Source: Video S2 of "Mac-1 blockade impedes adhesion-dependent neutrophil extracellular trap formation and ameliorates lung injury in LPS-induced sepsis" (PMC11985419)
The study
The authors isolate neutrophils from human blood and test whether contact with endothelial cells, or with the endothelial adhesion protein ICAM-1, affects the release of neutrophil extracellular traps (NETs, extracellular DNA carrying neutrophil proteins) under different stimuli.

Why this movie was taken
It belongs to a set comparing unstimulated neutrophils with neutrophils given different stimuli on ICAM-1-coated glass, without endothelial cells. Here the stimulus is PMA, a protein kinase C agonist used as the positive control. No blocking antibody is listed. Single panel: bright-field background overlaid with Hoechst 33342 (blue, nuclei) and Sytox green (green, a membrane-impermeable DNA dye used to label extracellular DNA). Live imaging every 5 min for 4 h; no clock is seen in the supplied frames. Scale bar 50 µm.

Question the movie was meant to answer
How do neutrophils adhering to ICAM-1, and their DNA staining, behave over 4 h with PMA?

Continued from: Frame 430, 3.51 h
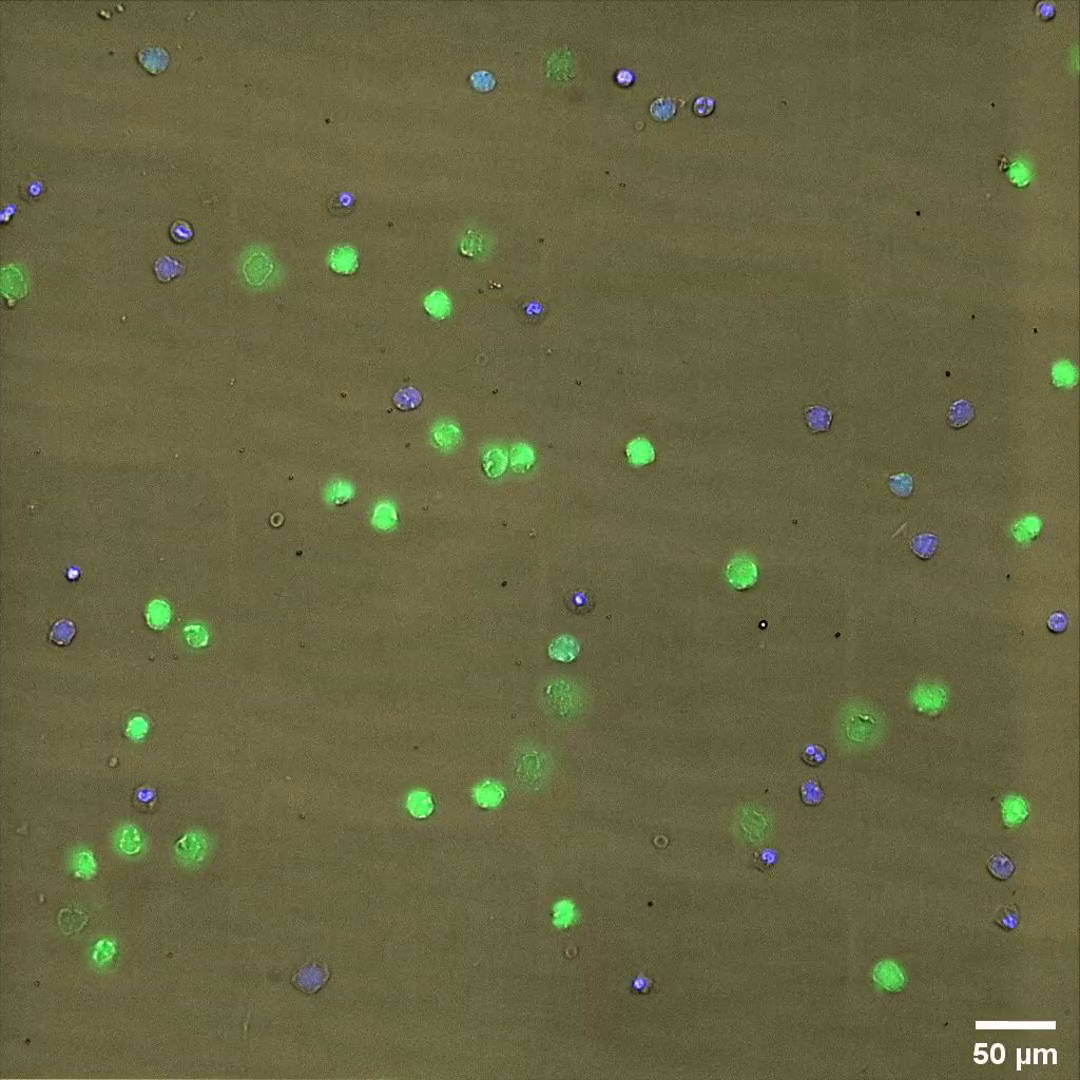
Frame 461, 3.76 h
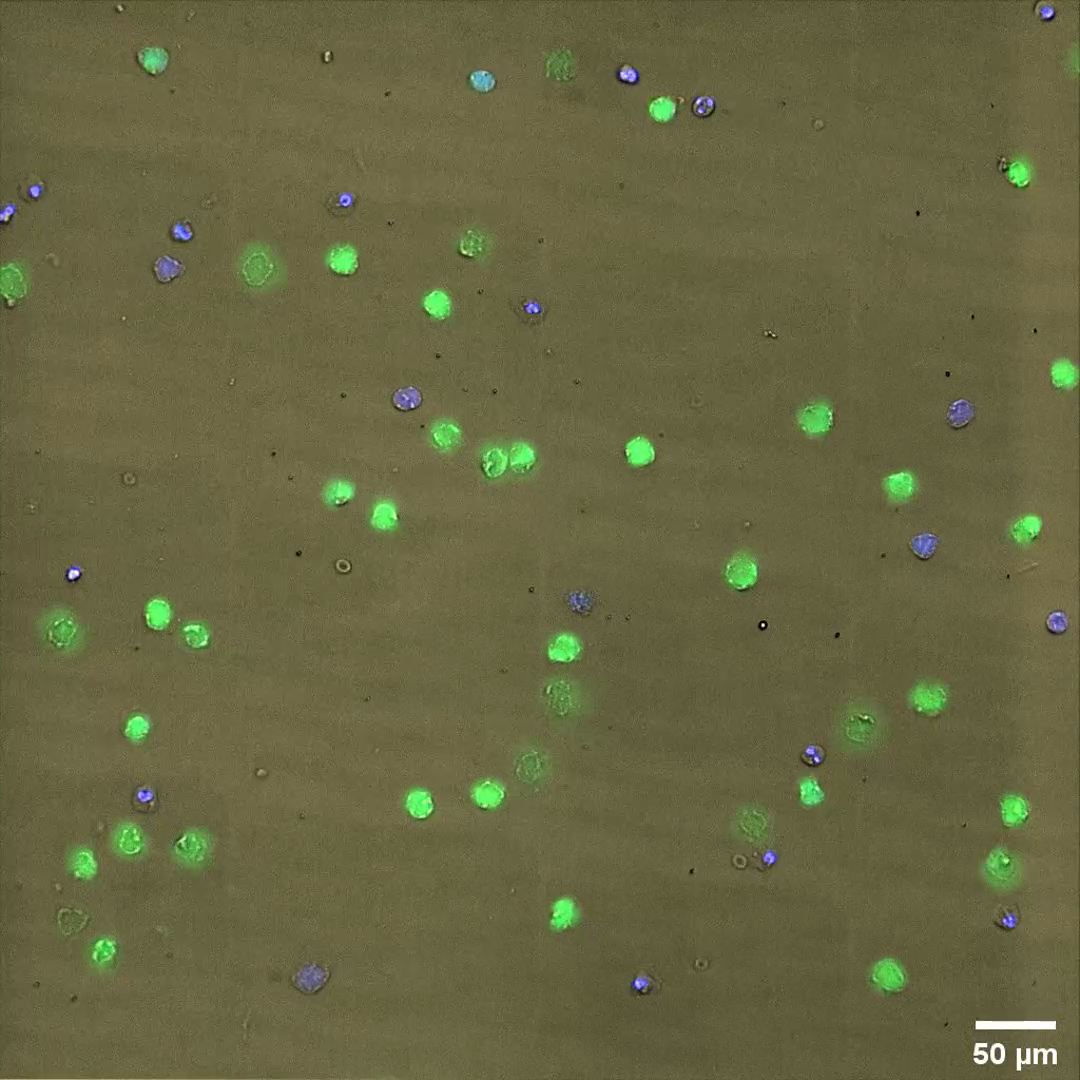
Late-decondensing and long-swollen neutrophils are both still reaching membrane failure: four more admit Sytox, bringing the total to about 44 of 65. Two, at the left by 3.55 h and the lower right by 3.68 h, become faint clouds nearly 30 µm across within one sampling step, so broad NET-like spread is still possible this late. One to the right of centre stains at 3.63 h and brightens by 3.68 h, with only a narrow halo. The fourth, probably the nucleus that became diffuse by 3.39 h, leaks on one side at 3.68 h and stains widely by 3.76 h, while its lobed neighbour stays sealed.

Most cells already leaking fill within 5 to 15 minutes, but two near the upper edge stain slowly and still only partly, so some breaches stay small or widen slowly.

Near the centre, the nucleus that had shrunk into a small bright ball disperses within one step, by 3.63 h, into coarse, speckled Hoechst over nearly twice its area without clear Sytox entry. Brief tightening preceded swelling in other cells here, so this may be late decondensation; nuclear fragmentation in a dying cell would look similar. About seven swollen cells remain sealed, and fourteen others stay mostly condensed.

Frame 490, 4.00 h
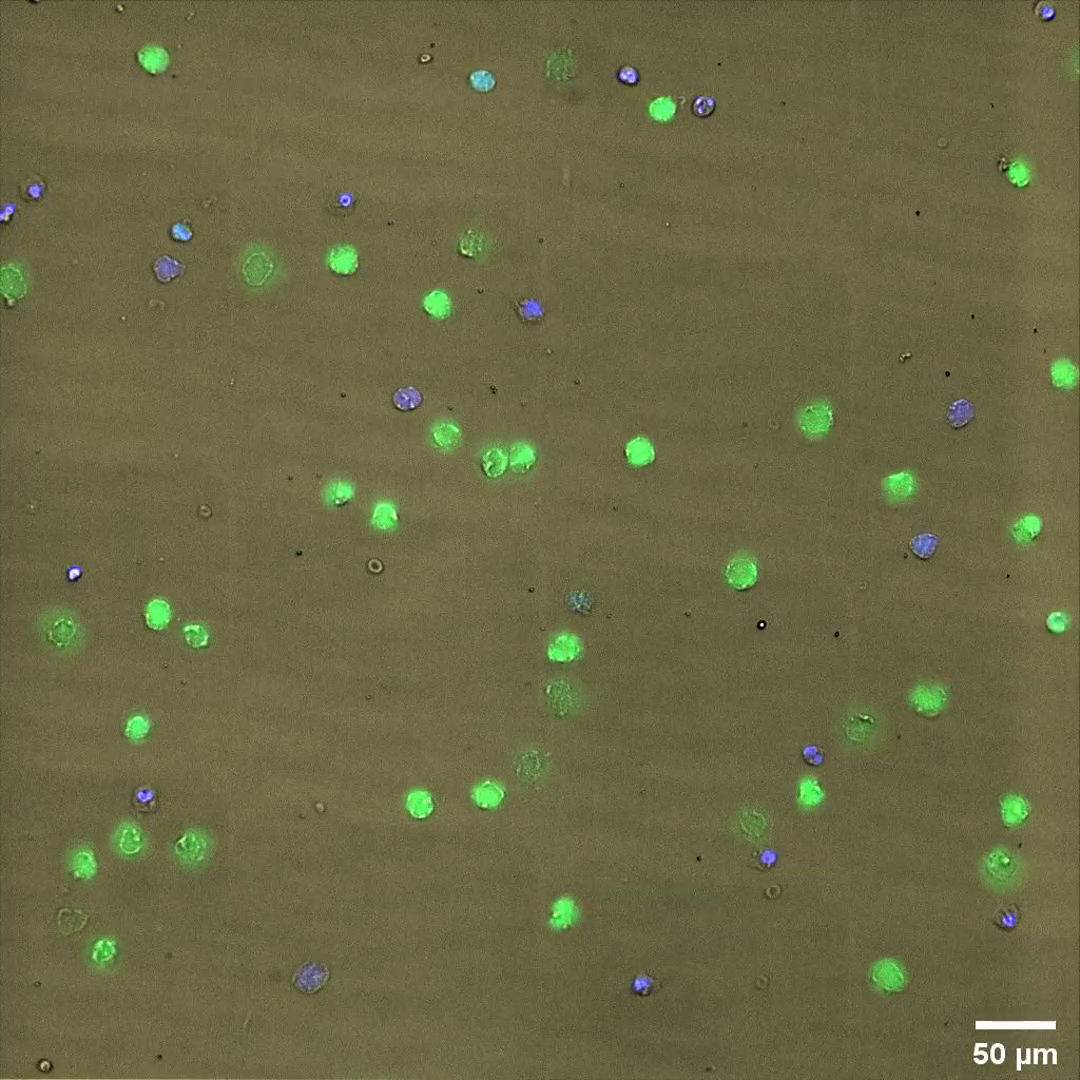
Neutrophils are still losing their membrane barrier as the 4 h recording ends: three more admit Sytox, bringing the total to about 47 of 65. The swollen cell at the right edge leaks on one side at 3.84 h and fills by 3.96 h within its own outline. Near the centre, the neutrophil whose nucleus abruptly dispersed at 3.63 h now stains faintly through its speckled chromatin, so its membrane leaks within about 15 to 20 minutes of that change. A small, irregular nucleus at the upper left stains partially, so it may be lysing without full swelling.

One partly stained cell near the upper edge finishes filling by 3.96 h. Its neighbour has gained stain slowly and steadily for well over an hour without breaking open, so some breaches stay small.

A lobed nucleus above centre becomes diffuse by 3.96 h. At the lower right, another neutrophil loses its sharp outline and its lobes look rounder and more even, perhaps early loosening. About six swollen cells remain sealed and a dozen stay mostly condensed. PMA on ICAM-1 therefore drives a prolonged, unsynchronised response, which broad DNA spread follows only in some cells.

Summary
PMA activates protein kinase C directly, so ICAM-1-anchored neutrophils can enter lytic NET release without an endothelial signal. In other work, oxidants and granule proteases then loosen chromatin before membranes fail; neither dye reports those early steps here. For about 1.1 h the cells stayed in place with condensed nuclei, lobed in many, and sealed membranes. The Sytox-positive cloud present from about 0.52 h came from outside the field. From about 1.1 to 1.23 h, lobes in a few cells merged into broad, diffuse Hoechst areas within 5 to 10 minutes; in several later cells the lobes first drew into smaller, brighter bodies. The first resident membrane failed between 1.43 and 1.47 h. Cells then ruptured individually: about 7 Sytox-positive at 2.04 h, 24 at 2.85 h, 36 at 3.26 h and 47 of 65 at 4.00 h, counting one cloud cut by the edge. Often Sytox entered one side before filling the cell. Some cells formed clouds 25 to 30 µm across; many kept their DNA near the cell outline. At the end about six swollen cells remained sealed and a dozen stayed mostly condensed.

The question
The movie clearly answers how the cells and their DNA staining behave. With PMA, neutrophils stay attached without crawling and mostly round up or swell. After a lag of over an hour, most decondense their chromatin and admit Sytox, at very different times. The 0.97 h frame shows the lag, 2.04 h shows swollen, sealed cells beside the first ruptures, and 2.85 and 4.00 h show the spread. It only partly measures NET release, because Sytox also stains DNA inside leaky cells and NET proteins are not labelled. Alone it cannot show what ICAM-1 contributes, and the time of PMA addition is not shown. In the companion movie without stimulus, cells on ICAM-1 crawl and only about 3 of some 200 stain by 4 h, so PMA is the main driver. With anti-Mac-1 and PMA about half still stain, against about two thirds by the same count here; single fields cannot establish a Mac-1 effect. In other work PMA-induced NET release did not need adhesion (PMC6781793).

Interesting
1. Chromatin swelling does not set a fixed delay to rupture. Among 32 cells where both could be timed it ranged from about 5 to 115 minutes, and two cells already swollen at 2.04 h, one at the upper left and one right of centre, still exclude Sytox at 4.00 h. In other work smaller neutrophils rupture sooner once chromatin fills them (PMC6138659); cytoskeletal or membrane strength may also matter. I am fairly sure of the spread, not its cause. Track cell volume, actin and lamin in single cells.

2. The spread DNA clouds fade soon after they form, and one lower-left remnant is almost unstained by 4.00 h. The brightest compact cells are at the display ceiling, so their steadiness does not show that they keep more DNA. Clouds fade by different amounts, which bleaching alone does not easily explain; DNA may dilute, detach or be digested. Final stained area may undercount release. Test nuclease inhibition, re-staining and reduced exposure.

3. Free DNA does not reliably recruit neighbours: a neutrophil beside the lower-right cloud stays condensed from 2.04 to 4.00 h, and nearest neighbours rupture about 47 minutes apart, no closer than shuffled times (about 45). This suggests individual thresholds, with moderate confidence: only 12 pairs lie within 40 µm, and those differ by about 33 minutes, short of clear evidence for contact effects. Repeat at higher cell density, and add purified NETs.

